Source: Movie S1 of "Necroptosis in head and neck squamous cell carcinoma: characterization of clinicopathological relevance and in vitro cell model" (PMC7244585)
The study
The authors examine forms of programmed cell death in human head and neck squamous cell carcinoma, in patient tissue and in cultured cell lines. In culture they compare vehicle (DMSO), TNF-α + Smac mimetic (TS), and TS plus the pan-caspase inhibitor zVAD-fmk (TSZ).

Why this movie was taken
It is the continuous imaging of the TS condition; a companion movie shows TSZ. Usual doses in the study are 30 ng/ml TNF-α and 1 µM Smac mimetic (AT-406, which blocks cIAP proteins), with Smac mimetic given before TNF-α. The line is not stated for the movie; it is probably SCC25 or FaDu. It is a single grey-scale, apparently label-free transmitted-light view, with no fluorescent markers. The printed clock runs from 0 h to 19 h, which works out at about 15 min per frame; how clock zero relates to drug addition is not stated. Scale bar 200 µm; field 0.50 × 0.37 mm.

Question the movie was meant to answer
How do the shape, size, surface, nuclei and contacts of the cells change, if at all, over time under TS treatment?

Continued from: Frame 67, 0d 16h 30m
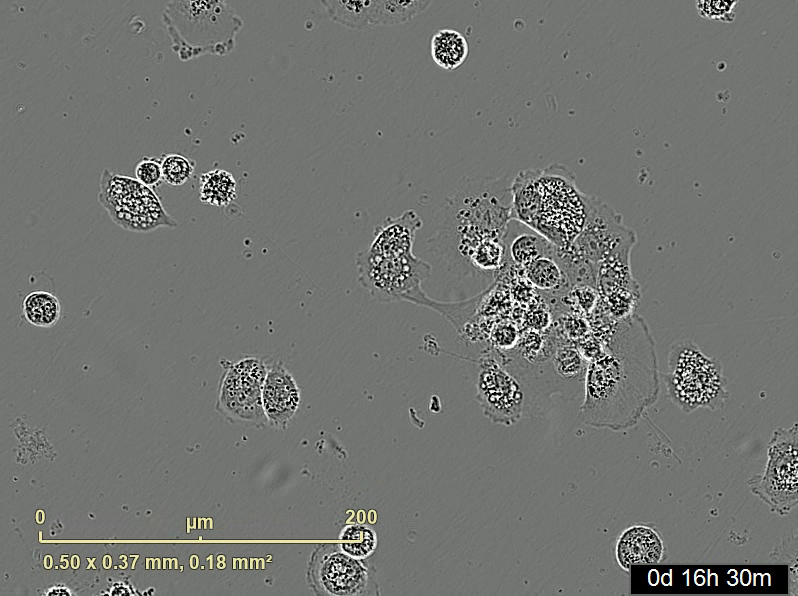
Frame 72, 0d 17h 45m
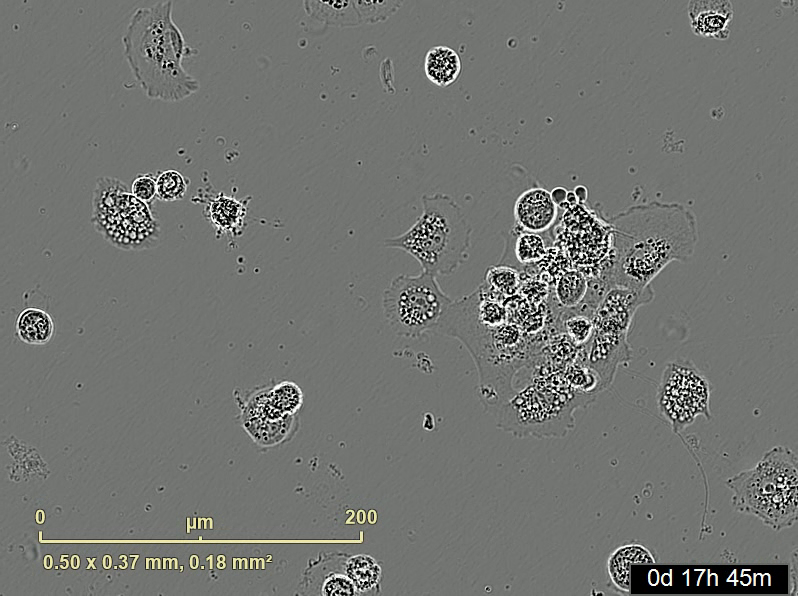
Late death, division and migration still run side by side. The granular upper-right cell, which earlier migrated, contracts from about 17 h, becomes lobed by 17 h 15 min and carries smooth, clear blebs by 17 h 45 min. Contraction without whole-cell ballooning favours apoptosis, though respreading or later membrane failure remains possible. The spiky sphere at left sheds small vesicles along beaded spikes, strengthening its death reading.

One member of the isolated pair divides: it rounds smoothly by 16 h 45 min, elongates by 17 h 15 min, and is two equal, smaller round bodies at 17 h 30 min, one lying over its partner. By 17 h 45 min they overlap, so the border between them is less clear. The upper-left flat cell crawls against the dying cell, then rounds within the last 15 min, possibly entering mitosis.

The fan-shaped cell migrates roughly 80 µm up the sheet's right margin, keeping a broad lamella, so it is clearly viable. The left-hand cells lose their taut tether by 17 h, separate, then regain contact with each other and the sheet, showing that these breaks are reversible.

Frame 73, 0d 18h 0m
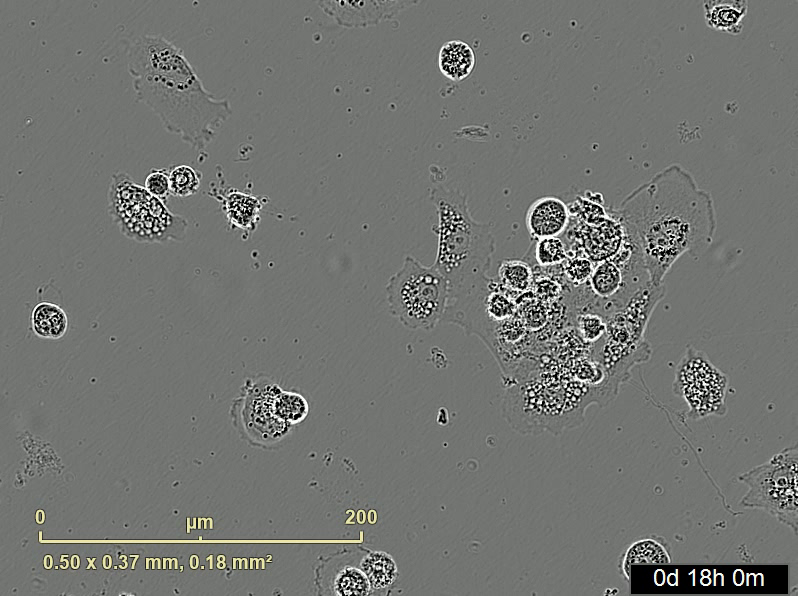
The granular upper-right cell moves further into death within 15 min. Its smooth, clear blebs give way to small, rough, granular lobes, and its body condenses and begins to separate into pieces. Bleb retraction or shedding, driven by actomyosin contraction, would explain this. The cell shows no whole-cell ballooning, so apoptosis remains the better reading. The round cell next to it stays smooth, bright-rimmed and undivided, consistent with mitosis but not yet proof.

Survivors around it keep moving, even allowing for the field's drift. The fan-shaped cell, its nucleus visible, pushes its lamella outward by roughly 20 µm, and the spread cell at far upper left extends by about 30 µm, both probably through actin assembly. The upper left-hand cell retracts its pointed tail into a taut edge as it spreads toward the sheet, a typical rear-contraction, front-extension pattern.

In the isolated group, the two new daughters draw together and partly overlie their partner, showing as one bright-rimmed body with a notch. They have not yet reattached.

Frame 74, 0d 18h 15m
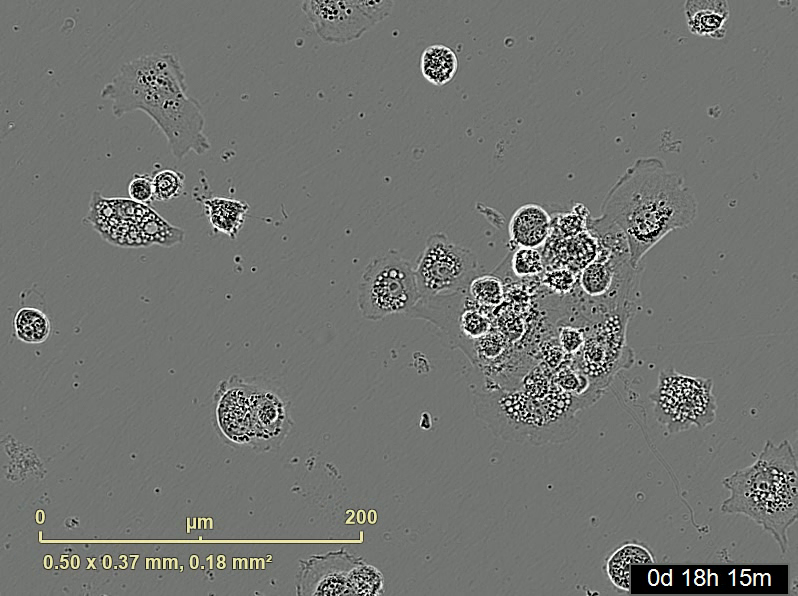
Survivors next to the dying cell turn protrusion into whole-cell movement. In the fan-shaped cell, the nucleus and surrounding granules shift roughly 15–20 µm toward the lamella it had already extended, while its rear draws into a narrow, taut edge. Actomyosin pulling on anchored front adhesions probably moves the cell body forward. The upper left-hand cell withdraws the rest of its long extension and becomes a compact, flat disc with a visible nucleus. It shows no blebs and keeps a thin margin, so this looks like tail retraction rather than death.

The granular upper-right cell stays contracted and rough, but its lobes draw closer together, so my claim that it was separating into pieces weakens. Apoptosis remains likely, without ballooning. The adjacent sphere has stayed round and undivided for about 30 min, still compatible with mitosis.

In the isolated group, the daughters lose most of their bright rim within 15 min and lie within the shared outline, with one small dense profile still raised. That fits re-adhesion beside their partner after cytokinesis.

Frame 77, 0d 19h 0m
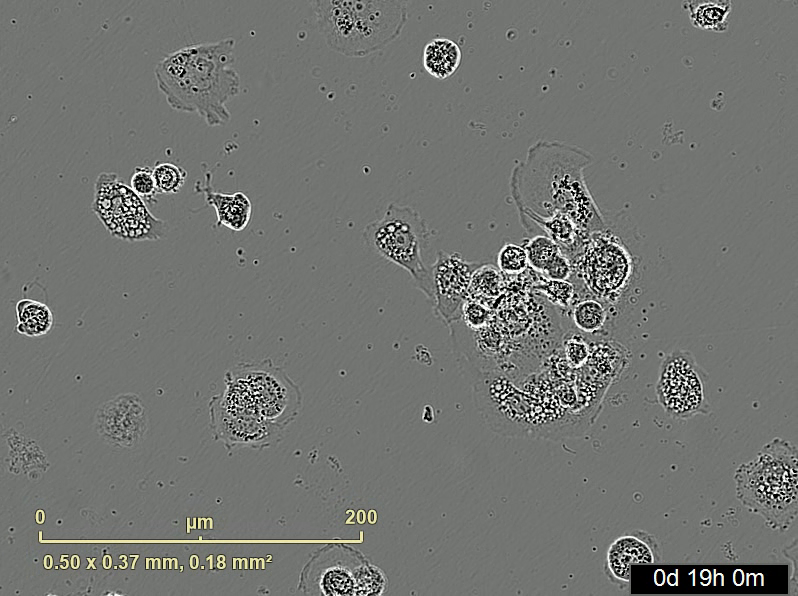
The smooth sphere at the sheet's upper edge was in mitosis: it becomes two overlapping round daughters by 18 h 30 min, and they remain pressed together as a two-lobed body at 19 h. TS therefore still permits cytokinesis at the end of the movie, though these daughters have not yet flattened. The isolated group flattens into a broad thin margin around three compartments by 18 h 45 min, as expected if both of its daughters have re-adhered beside their partner.

The granular upper-right cell loses its rough lobes by 18 h 45 min, and at 19 h is broad and round with a thin outer margin, so my apoptosis reading weakens. A small lobed body parts from it, either a fragment or a separate cell. Recovery by respreading fits best, but swelling before membrane failure cannot be excluded without a permeability dye.

The fan-shaped cell turns and crawls about 50 µm across the sheet's top, probably by repolarising its actin. One left-hand cell narrows without blebbing, then respreads against the sheet within 15 min. A pale granular remnant appears nearby at 19 h, probably dead material that drifted in and settled. TS thus leaves a mixed population in which contraction is often reversible, division continues and only rare cells have ballooned.

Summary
TNF-α receptor signalling can support survival or death; the Smac mimetic removes cIAP restraint, so caspase-8-driven apoptosis is expected when caspases are free to act. Actin-based adhesion, contraction and division determine what can be seen here without labels. At 0 h, joined islands and rounded or lobed single cells coexist. The islands spread and merge by 5 h, while single cells, and then sheet cells, contract and bleb within 30–45 min. Between 8 h 15 min and 9 h 45 min, contraction spreads through neighbours and the sheet shrinks to a flat core studded with compact bodies. From then on, gaps open and close as survivors crawl, respread and pull on one another. Clear divisions finish at about 4 h, 6 h 15 min, 10 h 15 min, 12 h, 14 h 30 min, 17 h 30 min and 18 h 30 min. Daughters fare differently: some re-adhere, while the 4 h pair blebs within 15 min and stays as two compact bodies to the end. By 19 h, flat, motile cells surround rounded bodies and new daughters. Several contractions proved reversible, so death is probable for some cells but rarely proven.

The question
Partly answered. Many cells change from broad and flat to small, rounded, lobed or beaded, and junctions loosen (compare 0 h with 9 h 45 min and 13 h). Others keep lamellae, visible nuclei and contacts, or regain them (the spreading cells at 16 h 30 min, the flat cells at 19 h). Nuclei remain visible in flat cells but are obscured in contracted ones, so nuclear condensation or fragmentation cannot be judged. Contraction, blebbing and fragments fit apoptosis for most dying cells. Ballooning is rare but present: one lone cell that had blebbed by 2 h 30 min swells a clear balloon from 7 h 15 min, about 28 µm across by 8 h, and a second ballooned cell drifts past by 9 h. In the companion TSZ movie, many cells carry such balloons by 6 h 15 min. The movie alone has no vehicle control, death marker or stated drug time, so it cannot attribute these changes to TS.

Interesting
First, rounding and blebbing often reversed: a bright-rimmed cell at the left margin flattened by 13 h 30 min. This could be weak adhesion, non-apoptotic blebbing or recovery after caspase activation (anastasis). Reversal is fairly certain; its cause is not. A live caspase-3/7 reporter with a permeability dye, tracked cell by cell, would separate these.

Second, a cell ballooned under TS although caspases were not blocked. Secondary necrosis after apoptosis, which caspase-3 can drive by cleaving DFNA5/gasdermin E (PMC5216131), fits the delay of about five hours after blebbing; necroptosis in a cell with low caspase-8 is the alternative. The balloon is certain, its cause a guess. Gasdermin E or MLKL knockout, with a permeability dye, would decide.

Third, the isolated pair left of the sheet rotated repeatedly from the first hours until one member divided at about 17 h 30 min, and the cells stayed joined. This suggests that contact and polarised motility remain coupled. I am confident of the motion, less of its meaning. Label nuclei and E-cadherin, then inhibit Rac or myosin, with vehicle controls.

Fourth, the far-left compact cell grew thin filaments to about 50 µm between 13 h and 13 h 45 min, then lost most without respreading. Dying monocytes make "beads-on-a-string" protrusions (PMC4490561); failed attachment is the alternative. Live actin and tubulin labels with annexin V, with and without zVAD, would test this.

